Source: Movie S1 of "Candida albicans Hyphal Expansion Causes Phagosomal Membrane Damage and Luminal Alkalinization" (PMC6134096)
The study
The authors let RAW 264.7 mouse macrophages engulf the fungus C. albicans, which can grow as yeast or as hyphae, and use live imaging to study the pH and the membrane integrity of the phagosomes that contain it.

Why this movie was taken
It belongs to the experiments on phagosomal membrane integrity. Before phagocytosis, macrophage endosomes and lysosomes were loaded for 60 min with sulforhodamine B (SRB, red), a dye that nominally does not cross membranes and that reaches the phagosome when these compartments fuse with it. The fungus is most likely the wild-type strain, as in the matching figure. Four panels: top left, cyan fluorescence (probably the labelled C. albicans; the dye is not stated for this movie); top right, SRB; bottom left, transmitted light (DIC); bottom right, overlay. Live spinning disk confocal microscopy at 37°C. The matching figure covers 4 h after phagocytosis, but the movie's own start time and frame interval are not given; no clock or scale bar is visible in the frames.

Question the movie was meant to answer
Where is the SRB in macrophages containing C. albicans, and does its distribution or brightness change over time?

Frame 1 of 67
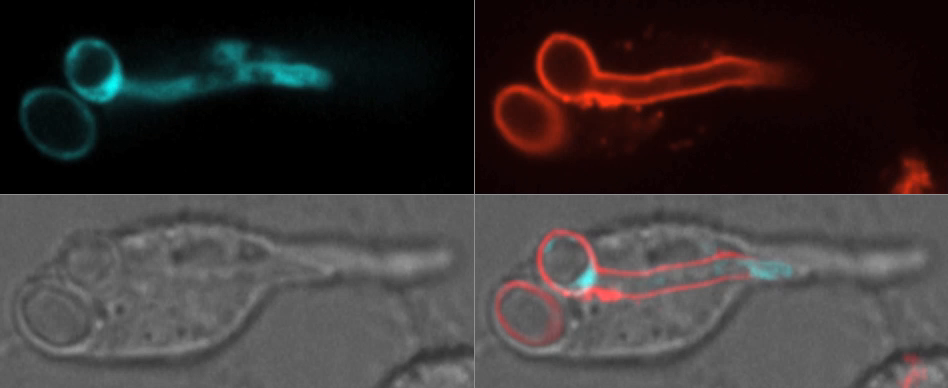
A RAW 264.7 macrophage holds *C. albicans* in phagosomes, compartments that normally mature by fusing with endosomes and lysosomes and so gain acid and hydrolases. One fungal cell has germinated: its round mother cell carries a long hypha, while the larger, oval neighbour shows no attached hypha in this plane. Hyphal growth forces the phagosome to enlarge, and lysosome fusion is one known source of extra membrane (PMC7713255). The experiment asks whether that membrane stays sealed: SRB preloaded into lysosomes should remain in the lumen if it does, and escape or fade if it ruptures.

At the start, fusion has already delivered SRB to both phagosomes, since dye lines each fungal cell and follows the hypha as two parallel edges. This fits a thin lumen squeezed between fungal wall and phagosomal membrane, although some dye may be bound to the wall. Bright clumps at the hyphal base are probably lysosomes docking or fusing, and scattered puncta are unfused SRB-loaded compartments. The macrophage cytosol stays dark, so there is no sign of gross leakage. The cell is drawn out into a process along the hyphal axis, probably stretched by fungal growth; SRB fades partway along the hypha, so either the phagosome ends there or it leaves the focal plane.

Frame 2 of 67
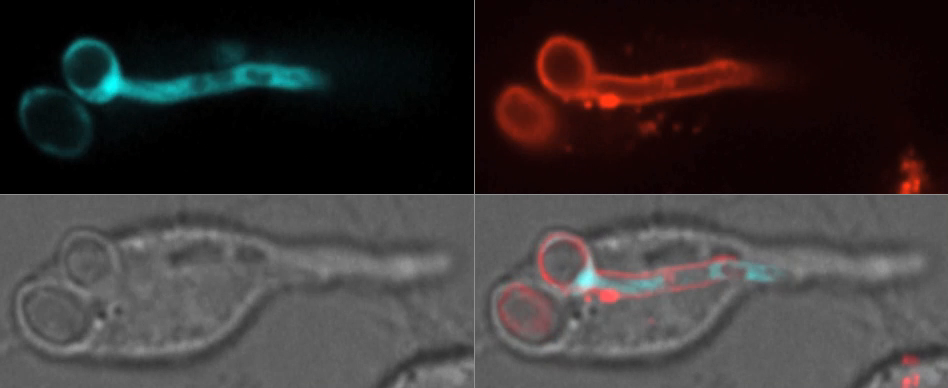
The SRB-loaded compartments keep moving and regrouping around a phagosome that still appears sealed. The irregular clump at the hyphal base has resolved into a compact bright body with a smaller punctum beside it, and puncta deeper in the macrophage have changed position. This fits lysosomes shuttling and perhaps coalescing against the phagosome, but one interval cannot show that their contents were delivered. SRB still outlines the hypha, and the cytosol remains dark. The slightly weaker outline, and dye now spread over the yeast's face, probably reflect a small focal shift rather than leakage.

In the fungus, the cyan label now fills more of the hypha but leaves dark gaps, and the mother cell is labelled mainly at its rim and neck. If the label is cytosolic, the gaps are probably vacuoles, which typically enlarge in the older parts of *C. albicans* hyphae. A faint SRB band crosses the hypha near one gap; it could mark a septum or overlying lumen. The hypha has not clearly lengthened.

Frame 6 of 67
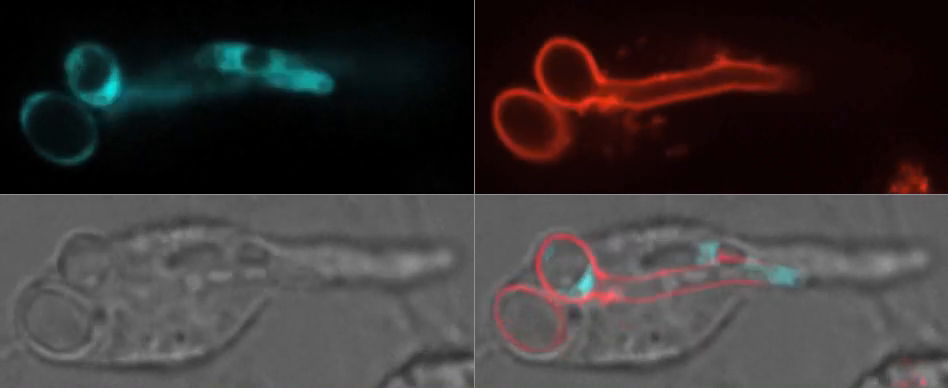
Both phagosomes still hold their SRB. Four near-identical frames are followed by an abrupt change in fluorescence and DIC together, so most of it is probably a focal jump, perhaps after a longer gap. The yeast's SRB now forms a complete, sharp rim around a dark interior, which supports dye confined to the wall-membrane space and the earlier view that its spread was focal. The macrophage cytosol remains dark.

The bright body stayed docked at the hyphal base, then became smaller and dimmer, merging with the phagosome lining. That would fit a lysosome emptying into the lumen, but refocusing could look the same.

In the fungus, a strongly labelled segment with a round dark gap, probably a vacuole, now lies at an angle to the SRB-lined hypha. It was a blur above the hypha before, so it may be a branch or second filament in another plane. The basal hypha's label has faded, through focus or vacuolation. The slightly longer SRB outline is not secure evidence of growth.

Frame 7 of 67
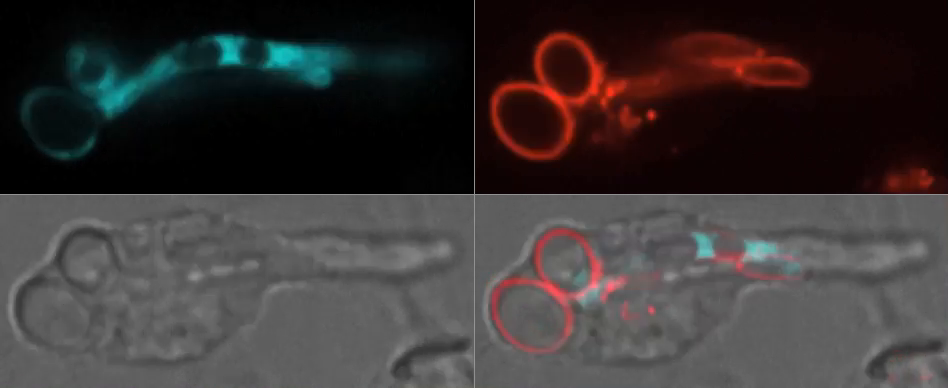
Both phagosomes remain sealed as far as SRB can show: complete rims enclose both round fungal cells, and no dye fills the macrophage cytosol. Much of the change is another focal shift, since the long parallel SRB edges vanish while DIC changes throughout, so the stronger rims do not prove fresh delivery.

The new plane clarifies the fungus. A small SRB loop closes around a rounded, labelled tip, suggesting that phagosomal membrane still encloses this hyphal end. Beside it, a fainter, elongated SRB outline surrounds a second stretch of filament, and weak fungal label continues into the macrophage process. There are therefore probably two filaments; the longer one, not the SRB-lined hypha first described, may be what stretches the macrophage. The label's sharp dark gaps, at least two along the filament, still fit large vacuoles in a labelled cytoplasm.

Bright SRB bodies are again clustered at the hyphal base and in nearby cytoplasm, so the earlier dimming there is weak evidence that a lysosome had emptied.

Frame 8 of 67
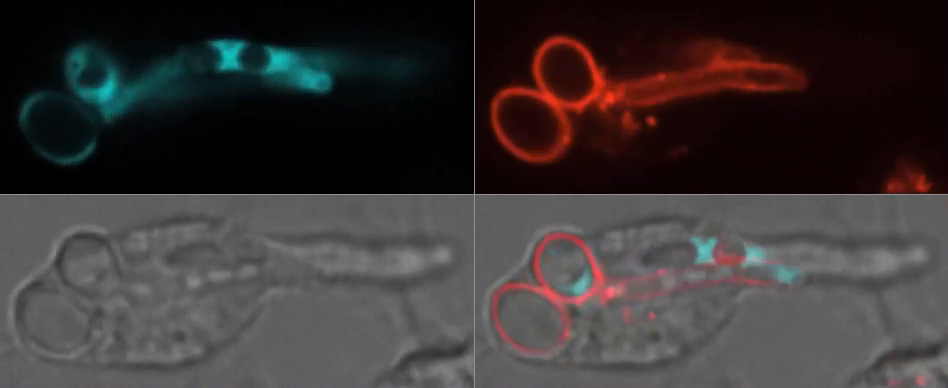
The phagosome now reads as one continuous, tight sleeve around the hypha: its two SRB edges run from the hyphal base and close around the labelled tip. This links the isolated loop in the last frame to the first hypha and supports the dye fading along the hypha earlier because it left the focal plane. The edges reappear without the tip advancing, as the fainter outline above blurs, so refocusing explains this better than growth or new fusion. The macrophage cytosol stays dark, giving no sign of rupture.

In the fungus, labelled cytoplasm fills the tip but is sparse along the middle of the sleeve. In other work, *C. albicans* hyphae keep cytoplasm at the growing tip while vacuoles fill older compartments, which probably applies here. The overlying filament's cytoplasm is pinched to a waist between two round gaps, as expected if swollen vacuoles press on it. In the smaller round cell, label forms a crescent beside the hyphal base, suggesting this is the mother cell and holds a large vacuole too.

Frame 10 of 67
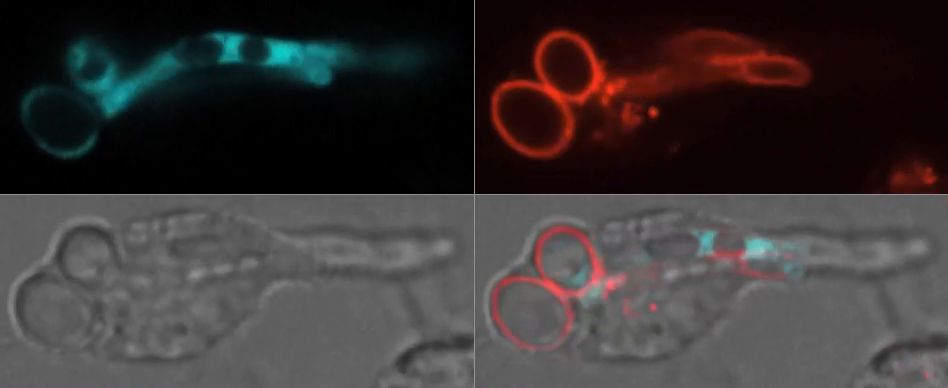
Both phagosomes still keep their SRB while the focal plane slides from the first hypha to the overlying filament. The SRB edges fade along the first hypha's middle as a faint, elongated SRB outline returns around the vacuolated filament, with no matching rise in cytosolic dye. The first hypha's tip stays in a closed SRB loop and has not clearly advanced, so the lost edges are better explained by focus than by rupture.

The fungal label now traces the second filament back as a nearly continuous band, through its large vacuoles, to the junction between the two round cells. It probably grew from the larger cell, whose label is only a thin rim, as expected if a vacuole has displaced its cytoplasm; both fungal cells would then have formed hyphae. The filament's distal label lies in the macrophage process. No sharp SRB sleeve is resolved there, but the process carries a weak, blurred SRB glow just above the level outside the cell, so dye may follow the filament out of focus.

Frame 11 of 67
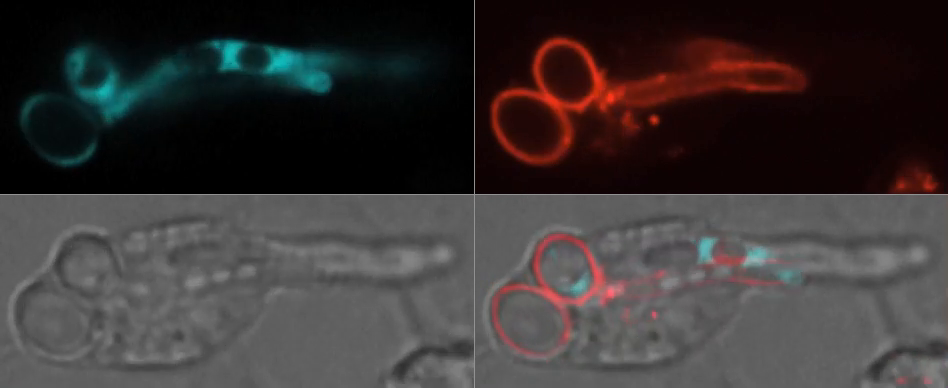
The first hypha's phagosome is still a single closed sleeve. Both SRB edges again run unbroken from the hyphal base to the rounded tip, so the stretch that faded in the last frame had not lost its dye. As the sleeve returns, the second filament's label near the round cells and the SRB outline over it both blur, which again points to refocusing. The macrophage cytosol remains dark, and the tip has not clearly advanced.

The isolated SRB punctum and the docked clump at the hyphal base keep their places relative to the fungus, so there is no sign of new lysosome delivery. A small bead of SRB on the sleeve's edge could be a docked compartment or a local widening of the lumen.

In this plane, DIC shows a row of pale, rounded bodies within the sleeve, where fungal label is sparse while the tip stays labelled. They are probably vacuoles in series, which supports the idea that this hypha's cytoplasm is concentrated at its tip.

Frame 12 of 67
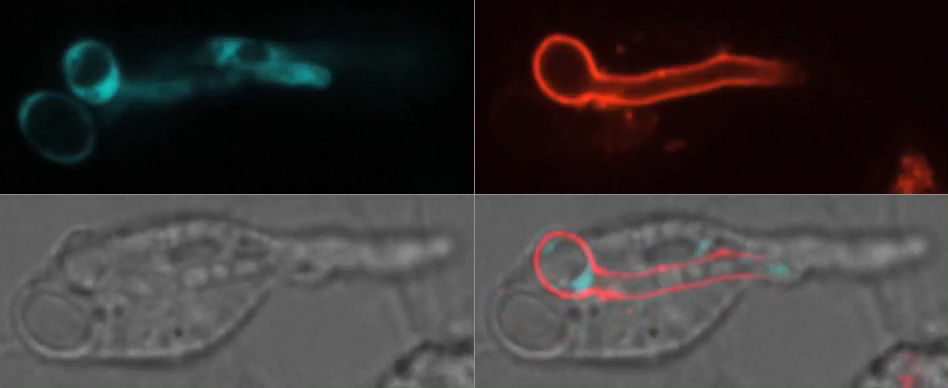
One phagosome has lost its SRB while its neighbour has kept it, which is best explained by rupture of the membrane around the larger fungal cell. Within one interval its bright SRB rim falls to background, yet the cell remains in place with its fungal label still visible, and the rim was visible earlier in similar focal planes, so refocusing is an unlikely cause. Bleaching should also have dimmed the adjacent phagosome, which still outlines the smaller mother cell and its hypha brightly. The two phagosomes were therefore separate compartments, and the lost dye was probably mostly free in the lumen rather than wall-bound.

The weak SRB glow along the macrophage process disappears in the same interval, so the ruptured compartment probably followed the second filament out into the process. Strain from that long filament may have torn the membrane, although fungal toxin damage could contribute. A small bulge containing a dark body appears in DIC at the base of the process at the same moment; a membrane response to the rupture is a guess. The SRB haze within the macrophage is no brighter than before, so escaped dye is not detected, as expected if a thin lumen empties into a much larger volume. The intact sleeve fades at its tip, which is not secure evidence of a breach.

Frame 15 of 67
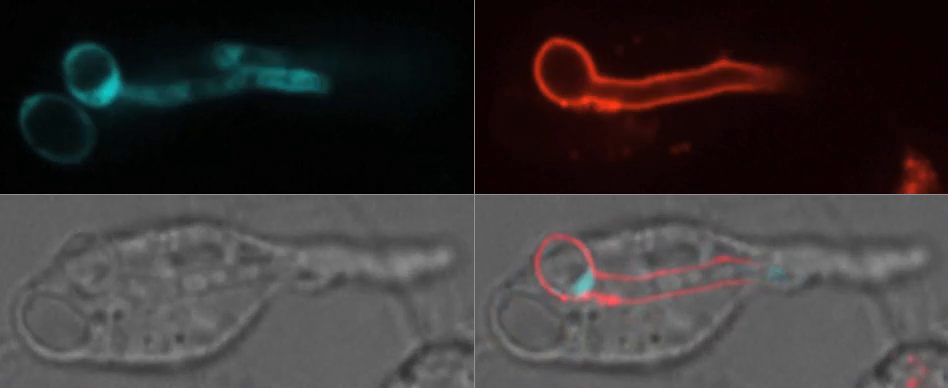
The larger fungal cell's phagosome stays empty of SRB, with no rim returning over several frames as focus drifts. This strengthens the case for a lasting loss of membrane integrity: even if the membrane has since resealed, lysosome fusion has not visibly refilled the lumen. The SRB glow along the process has not come back either. The neighbouring phagosome still holds SRB around its mother cell and hypha, so damage remains confined to one compartment. Its fading end has not retreated, and the label at the fungal tip has not clearly advanced.

The macrophage keeps its outline and internal texture in DIC, so rupture has not led to immediate lysis. The small bulge with its dark body persists at the base of the process. A weak SRB haze remains below the hyphal base, but it is patchy, no brighter than before the rupture, and could be out-of-focus compartments rather than cytosolic dye. Puncta there briefly reappeared and faded again, so their scarcity just after the rupture was probably focal, not lysosome loss.

SRB bodies remain clustered along the hyphal base, probably docked lysosomes, without proof of delivery.

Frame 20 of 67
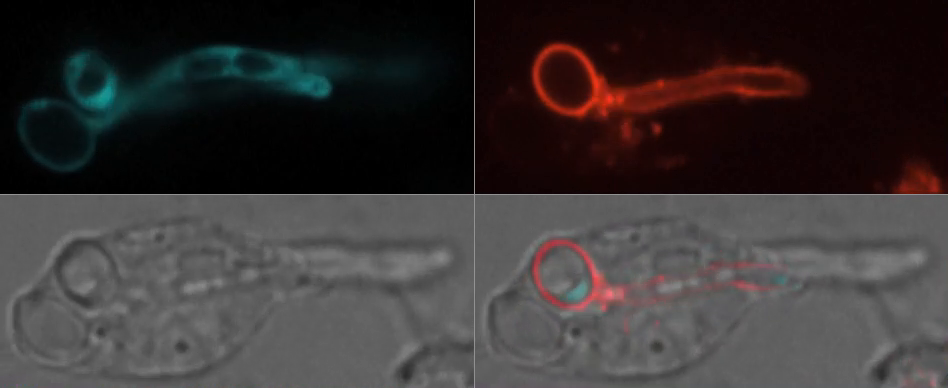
The ruptured phagosome remains empty along its whole visible extent. The focal plane has moved back to the larger cell's filament, with its big vacuoles sharply resolved, yet no SRB sleeve surrounds it, although a similar plane showed one before the rupture. This further supports filament and larger cell having shared the compartment that lost its dye. The filament keeps its label and shape, so the fungal cell itself appears intact.

The neighbouring phagosome remains sealed: its SRB closes around the hyphal tip again, so the earlier fading there was focal, not a breach. Dye across the middle of the sleeve, with weaker edges, fits an optical section grazing its roof rather than leakage. A small round gap is resolved in the fungal label at this tip, probably a vacuole in the apical cytoplasm.

The haze below the hyphal base resolves into discrete SRB puncta, so at least part of it was unfocused endosomes or lysosomes. They keep dye, which argues against widespread lysosomal rupture, although the brightest is weaker than in a similar plane just before the rupture. Neither filament has clearly lengthened.

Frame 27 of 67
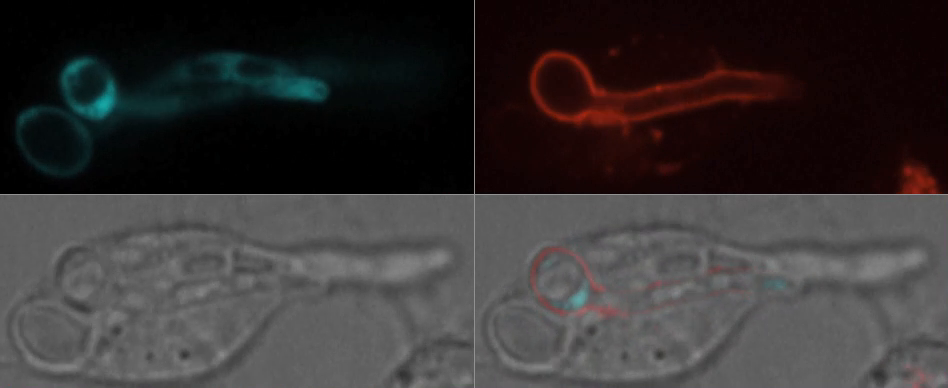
The surviving phagosome has begun to lose SRB while keeping a continuous outline. Its rim has lost about a third of its signal since frame 20, mostly after about frame 22, unlike the one-interval loss around the larger cell. The neighbouring macrophage's SRB has stayed nearly constant, so bleaching does not explain the fall; slow leakage is likely, although dilution by fluid entry or fusion with dye-poor compartments cannot be excluded. The larger cell's compartment has not regained SRB.

The compartment's shape is now clearer: the SRB rim around the smaller mother cell opens at the neck into the two edges of the hyphal sleeve, so mother cell and hypha share one continuous lumen. Focus has probably moved to the neck's mid-plane, so the SRB bodies that crossed it now lie mainly along one side.

A thin SRB spur has lengthened at the sleeve's bend and persists. It may be a tubule leaving the phagosome or a tubular lysosome docked there. Neither hypha has clearly lengthened, and the macrophage keeps its outline, so it has outlasted the rupture so far.

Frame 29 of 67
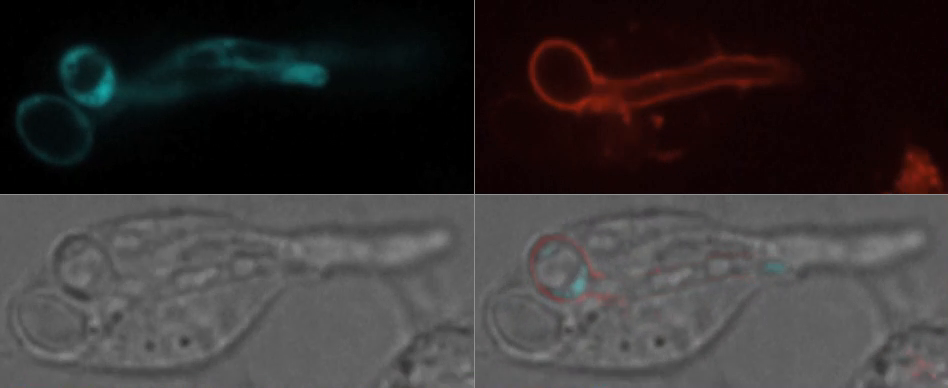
The surviving phagosome goes on losing SRB but keeps its shape. Its rim is dimmer again by about a sixth over two frames, while SRB in the adjacent macrophage is unchanged, which favours a leak or dilution specific to this phagosome over bleaching. SRB still runs unbroken from the smaller mother cell along both sides of the hypha, so any breach must be small. The larger cell's compartment stays empty.

The first hypha's cytoplasm is divided more sharply than before. In the basal stretch, fungal label stops at an abrupt, nearly straight edge before blurring again, and a bright cap fills the tip and ends just behind it. The poorly labelled stretch between them is probably vacuole, though a septum could form the basal edge. The cap has not advanced, so growth is slow or stalled on this timescale.

The SRB spur at the sleeve's bend persists at similar length, so it is not a brief focal flicker. The SRB bodies at the hyphal base have changed shape, with one tongue reaching into the macrophage. This fits mobile or tubular lysosomes, but focus could contribute.

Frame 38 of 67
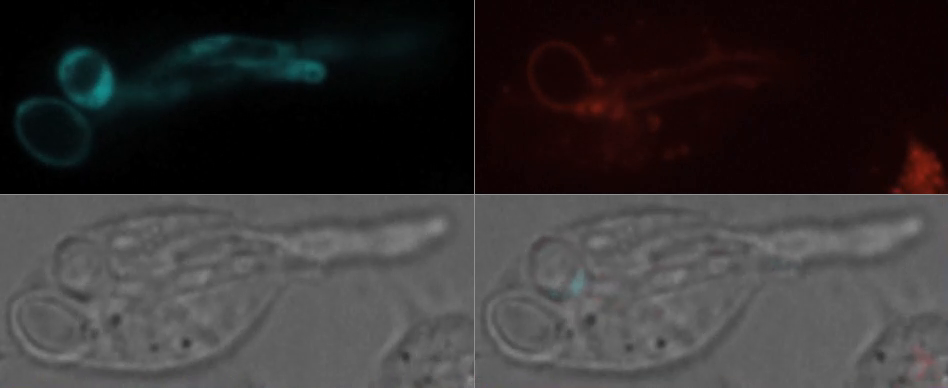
The surviving phagosome is losing SRB steadily, probably by slow leakage through a membrane that still looks continuous. The rim around the mother cell has lost about 70% of its frame-29 signal and both edges of the hyphal sleeve dim with it, as expected of one shared lumen, yet all remain traceable. The neighbouring macrophage's SRB stays level. Free SRB bodies in the infected cell dim too, by roughly half, but less than the phagosome; focus, or exchange of dye with the leaking compartment, might explain that.

This contrasts with the sudden loss around the larger cell, and small or transient pores could explain the slower pace. Hyphal stretching or the fungal toxin candidalysin might open them, but neither is shown here. Dilution by fluid entry or fusion remains possible, although the lumen has not visibly widened. The haze around the hyphal base has not brightened, so escaped dye is not detected.

The second filament's vacuoles reorganize: the two round gaps and the waist of cytoplasm between them give way to a single elongated gap, with more label behind it. Fusion or reshaping of vacuoles is likely, though a change of plane could contribute. The small gap at the first hypha's tip persists, the tip has not clearly advanced, and the macrophage keeps its outline.

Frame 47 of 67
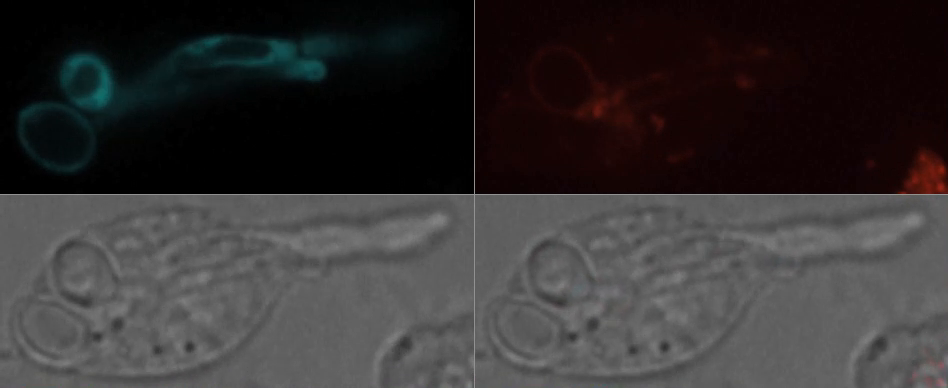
The surviving phagosome's SRB has halved again, continuing the slow leak. Its rim is now a thin, faint ring that still closes around the mother cell, and the hyphal sleeve survives as broken traces. Part of the sleeve's fading came with a focal shift midway, but the rim stays resolved and still dims. SRB bodies docked at the hyphal base, and others now evident just behind the hyphal tip, outshine the sleeve and have stopped dimming much. Many endosomes or lysosomes therefore still hold dye, and if any are fusing with the phagosome, delivery is not keeping pace with the loss. Cytosolic SRB does not rise, as expected if a thin lumen empties into a much larger volume; gradual dilution within the phagosome remains possible.

The smaller mother cell changes as its phagosome empties: label that formed a crescent beside a large vacuole now makes a thicker, more even ring around a smaller gap. Its vacuole has probably shrunk or been displaced. In the second filament, one long vacuole fills the labelled segment, which ends at a narrow, straight dark gap, probably a septum. The first hypha's tip has not advanced. The macrophage keeps its outline, so this second loss has not lysed it.

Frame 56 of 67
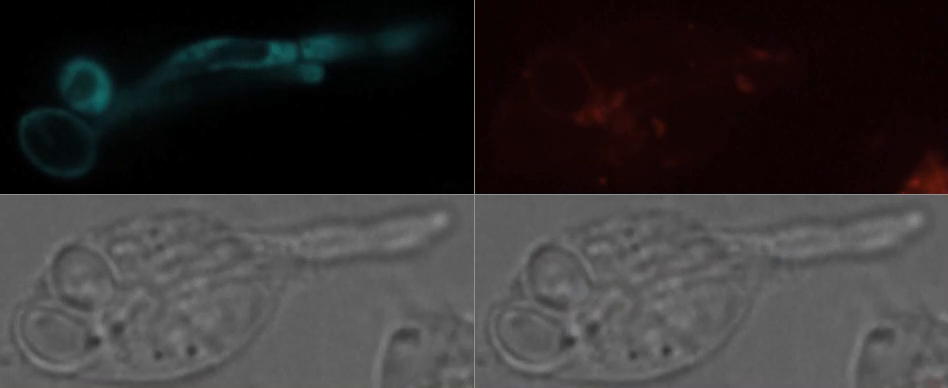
The leak is nearly complete: SRB around the smaller mother cell is now a barely traceable ring, and only wisps of the hyphal sleeve remain. The decline since the last note is slow, and some of it is a late focal shift that also softens the neighbouring macrophage's SRB, so this interval alone does not prove further leakage. SRB bodies near the hyphal base and tip persist, so many endosomes or lysosomes still hold dye without visibly refilling either phagosome. Fungal label thickens further around the smaller mother cell's shrinking central gap.

In the second filament, fungal label sharpens beyond the narrow, straight gap, which stays in place. Labelled cytoplasm on both sides supports a septum. Label runs far into the process seen in DIC, so the hypha probably forms its core. No SRB surrounds it there, but its compartment emptied earlier, so this does not show whether macrophage membrane still covers it. Its tip has not clearly advanced.

The neighbouring macrophage reshapes its edge within a few frames, probably by ruffling, whereas the infected cell keeps its outline, still without visible lysis.

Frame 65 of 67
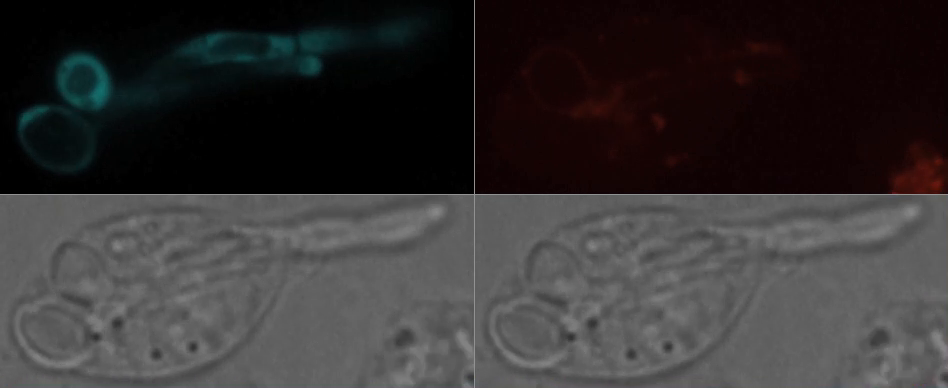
The leak has reached a plateau: the smaller mother cell's SRB ring is as faint as before but still closed, with weak traces along its hypha. The remaining dye may be bound to the fungal wall or trapped in a lumen that has stopped leaking; this movie cannot distinguish them. The larger cell's compartment stays empty. SRB bodies near the hyphal base and tip persist, some dimmer as focus shifts, so the surviving lysosomes still do not visibly refill either phagosome. A very faint, even SRB haze marks the macrophage body, but it is no brighter than before the leaks, so it gives no evidence of accumulated escaped dye; background fluorescence and out-of-focus light would suffice.

Focus moves from the second filament back to the first hypha's tip. That tip, the probable septum and the far end of the process all keep their positions, so neither hypha clearly grows. The infected macrophage keeps its outline despite two leaky phagosomes. Its neighbour, still full of granular SRB, changes its edge as more of it comes into view.

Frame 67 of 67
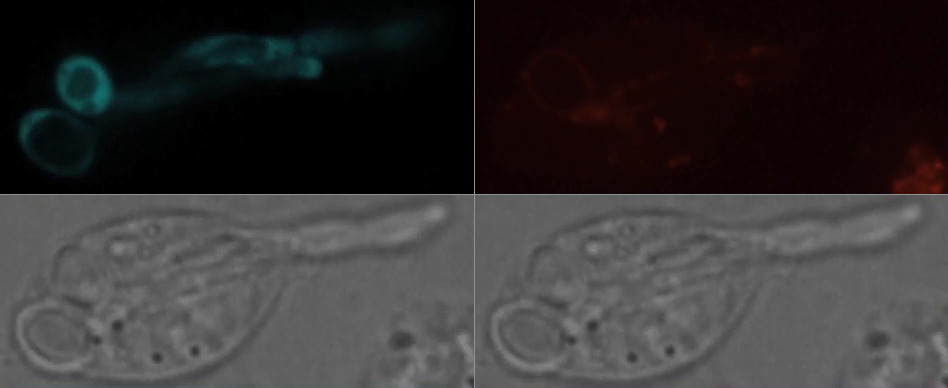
The system holds steady to the end, with one phagosome emptied and the other leaking down to a faint remnant. The smaller mother cell's closed SRB ring does not fade further. As focus moves from the second filament to the first hypha, fungal label joins that mother cell more clearly to its tip and thin SRB lines reappear along the hypha. The sleeve therefore still holds some dye, and part of its recent broken look was focal. Whether this dye is free in the lumen or bound to the wall remains open.

SRB bodies near the hyphal base and tip persist, and one deeper in the macrophage shifts slightly, while the larger cell's compartment stays empty. Over the movie, dye thus left one phagosome abruptly and the other gradually, most simply through separate membrane failures, without visible general lysosomal rupture. The infected macrophage keeps its outline and neither hypha clearly lengthens, so gross lysis or continued visible growth was not needed for the later loss.

